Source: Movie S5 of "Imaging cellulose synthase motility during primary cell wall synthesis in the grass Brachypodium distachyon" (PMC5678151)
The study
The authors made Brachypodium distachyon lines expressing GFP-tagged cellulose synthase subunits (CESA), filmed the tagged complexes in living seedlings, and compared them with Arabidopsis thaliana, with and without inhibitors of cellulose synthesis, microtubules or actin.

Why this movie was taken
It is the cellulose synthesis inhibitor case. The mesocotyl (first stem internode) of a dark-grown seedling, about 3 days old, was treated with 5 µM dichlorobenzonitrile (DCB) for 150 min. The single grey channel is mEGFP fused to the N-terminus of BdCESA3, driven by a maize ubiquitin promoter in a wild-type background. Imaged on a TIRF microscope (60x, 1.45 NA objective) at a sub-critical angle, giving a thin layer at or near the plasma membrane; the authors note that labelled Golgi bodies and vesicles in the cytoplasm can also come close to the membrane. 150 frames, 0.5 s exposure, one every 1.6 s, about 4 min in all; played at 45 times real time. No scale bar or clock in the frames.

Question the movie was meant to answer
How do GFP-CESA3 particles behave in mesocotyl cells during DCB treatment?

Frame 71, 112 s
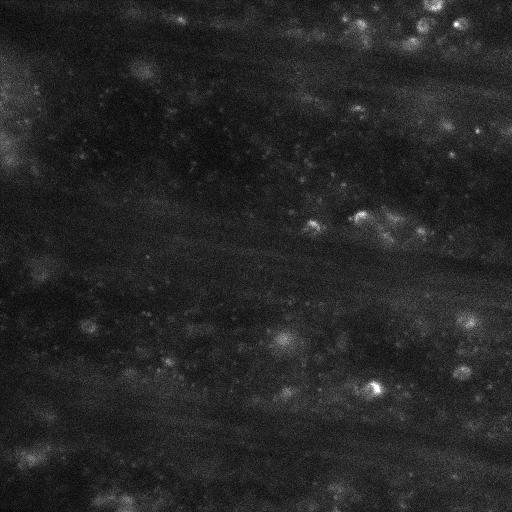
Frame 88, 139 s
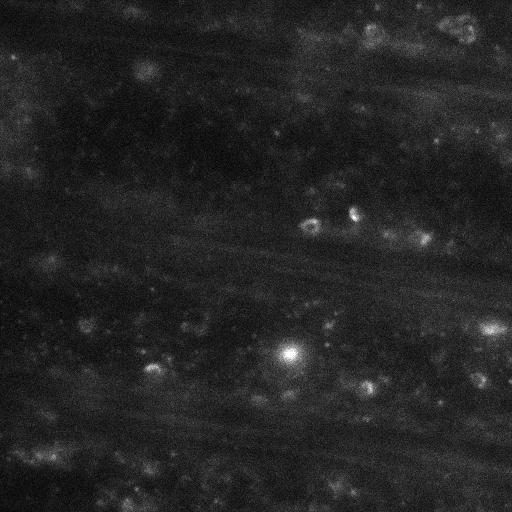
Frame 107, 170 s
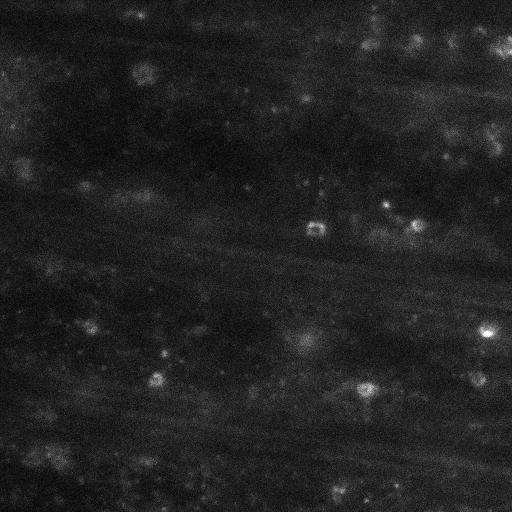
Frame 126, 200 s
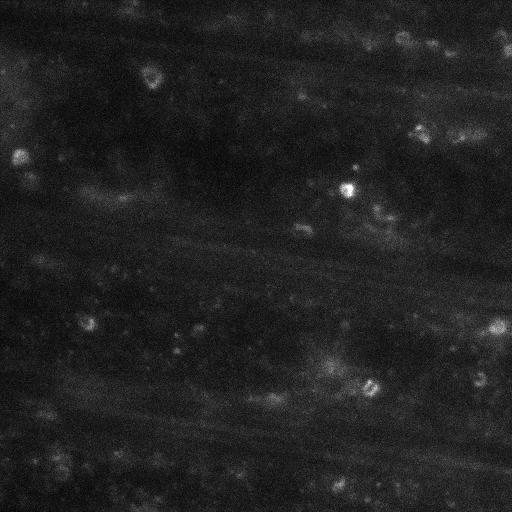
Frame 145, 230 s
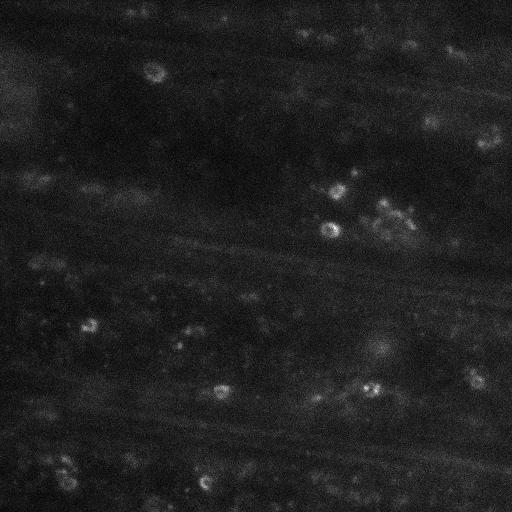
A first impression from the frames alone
A small CESA3 punctum creeps at a speed between membrane synthase and Golgi. A sharp punctum is visible near the same place from about 115 s. Between about 170 and 224 s it shifts steadily by roughly one ring diameter along the cell, and it continues after its neighbouring stack has gone. If a ring is about a micrometre, that is of order one micrometre per minute: much faster than the authors' untreated mean for complexes, and several times slower than the running stack. In Arabidopsis, small CESA compartments can follow the ends of depolymerising cortical microtubules, which could give such slow, persistent movement. That explanation is a guess here because microtubules are not labelled. If correct, it would be a third motility class under DCB in a grass.

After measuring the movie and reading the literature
Small cellulose-enzyme speck hops one micrometre, then parks
In a grass stem cell treated with a cellulose-synthesis blocker, one bright speck carrying the cellulose-making enzyme moved about one micrometre in half a minute and then stopped; it was the only such case found and may be an ordinary small cell carrier, but what it is and what moved it cannot be told from the movie.

One punctum, 1 of 106 long tracks in this DCB movie, moved more than 0.6 µm in 29 s. The tests needed to say what moved it, a microtubule or actin marker and repeat movies, cannot be run here, and the other movies gave no confirmed repeat. The first reader's displacement is therefore real, but its steadiness and its 'third class' are not supported.

What is seen. The punctum is detected in every frame from 70 to 150; identity is least certain at frames 86-90 and clear from 98. By the Fig. 4 scale bar it moved 1.0 µm between frames 107 and 145. Drift was mostly below a pixel against about 15 pixels of motion, and injected moving spots were recovered accurately. Motion came in phases: opposite drift, dwell, a 0.83 µm run at about 2 µm/min beginning as the neighbouring ring-shaped stack left, and a final dwell. That timing is one coincidence.

How unusual it is. Its largest 29-s displacement, 1.00 µm, exceeds the 0.57 µm maximum of 105 other tracks. Averaged over its whole life it is not an outlier: 554 nm/min against a maximum of 649. It is brighter than membrane-type puncta, but its width falls within their range, and 2 of 18 other bright tracks jitter as much.

What is inferred. A small trafficking compartment just below the membrane fits best. In Arabidopsis, SmaCCs/MASCs alternate long pauses with rapid bouts and can be left behind by a departing stack. A Golgi/TGN fragment or a loosely held vesicle remains possible. Chance motion is not excluded: diffusion at 0.002 µm²/s gives such a move with probability 0.14, and the estimate along x is 0.0017.

Elsewhere. In control, oryzalin and latrunculin movies, 1 of 147, 3 of 357 and 1 of 495 tracks passed the same threshold; those viewed were Golgi-sized bodies, clusters or swapped tracks. Neither DCB-specificity nor dependence on microtubules can be claimed.

The paper does not report this object. It mentions vesicles near the membrane only in general, and its figures plot averaged speeds. Its 2-pixel link limit would break this track into pieces. What remains new is one unlabelled candidate for a known compartment type, in a grass.

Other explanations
These overlap: 1 and 2 are causes of motion, 3-5 are alternative identities or artefacts.
1. Depolymerising microtubule end (the reader's proposal): about 20%. For: pauses and a micron-scale run. Against: reversal and dwells rather than the steady persistent motion proposed; untested.
2. Passive, actin-driven or streaming motion of a loosely held vesicle: about 40%. For: onset as the stack leaves, large jitter. A 0.9 µm move has P = 0.14 for diffusion at 0.002 µm²/s, 0.38 at 0.003, 0.007 at 0.001, under 0.0001 at 0.0005 or below. The x-axis estimate for frames 98-150 is 0.0017 µm²/s, so chance motion is not excluded; a flat final MSD argues against one constant rate.
3. Golgi/TGN fragment or edge of a deeper body: about 25%. For: appears with the arriving stack (frames 71-74). Against: stays compact; steps uncorrelated with the stack's (0.13, -0.05), though positions are anticorrelated (-0.81 in x, -0.49 in y).
4. Fast plasma-membrane complex: about 5%. Against: displacement and jitter. For: normal width.
5. Two puncta joined, or drift: about 5%. Against: continuous kymograph over frames 98-150, small drift. For: uncertain frames 86-90.

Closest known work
Nearest opened: PMC10656550 (passages). Arabidopsis SmaCCs/MASCs left at cortical microtubules when a Golgi stack moves off; irregular motion; tracking of depolymerising ends. Same: a small CESA-labelled spot stays when a stack leaves and moves irregularly. Differs: Arabidopsis, markers, many events, visible tails, no DCB.
PMC3952479 (passages): SmaCC/MASC pausing with intermittent rapid motility; induced by osmotic stress or cellulose inhibitors.
PMC3557698 (passages): static or erratically moving SmaCCs after clearing-type inhibitors; DCB instead gives membrane accumulation.
PMC5768717 (passages): moss CESA under DCB, mean 18 nm/min; no small-compartment class in passages read.
PMC6161165 (passages): tracking of membrane complexes.
PMC8745698: not opened.
Gutierrez 2009 and Crowell 2009: known only through the above.
Left as new: one unlabelled candidate in a grass under DCB.

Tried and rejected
Steady creep: rejected by phase-wise fits. Stitching or drift over frames 98-150: rejected. A repeatable class: 1 of 106 tracks here, none confirmed in three other movies. DCB-specificity: not supported. Width as evidence for a different object: withdrawn, since it falls in the membrane-type range. Jitter as a distinguishing feature: weakened, since 2 of 18 other bright tracks match it. Diffusion: rejected only at or below 0.001 µm²/s. Other candidate spots in this movie: one compact bright spot near x 430, y 240 (frames 27-37) looked almost stationary, and one appears beside a ring near x 187, y 331 (frames 144-149), too brief to track. Positive control: membrane-type tracks had medians of 196 (control) and 71 nm/min (DCB), the paper's direction of effect.

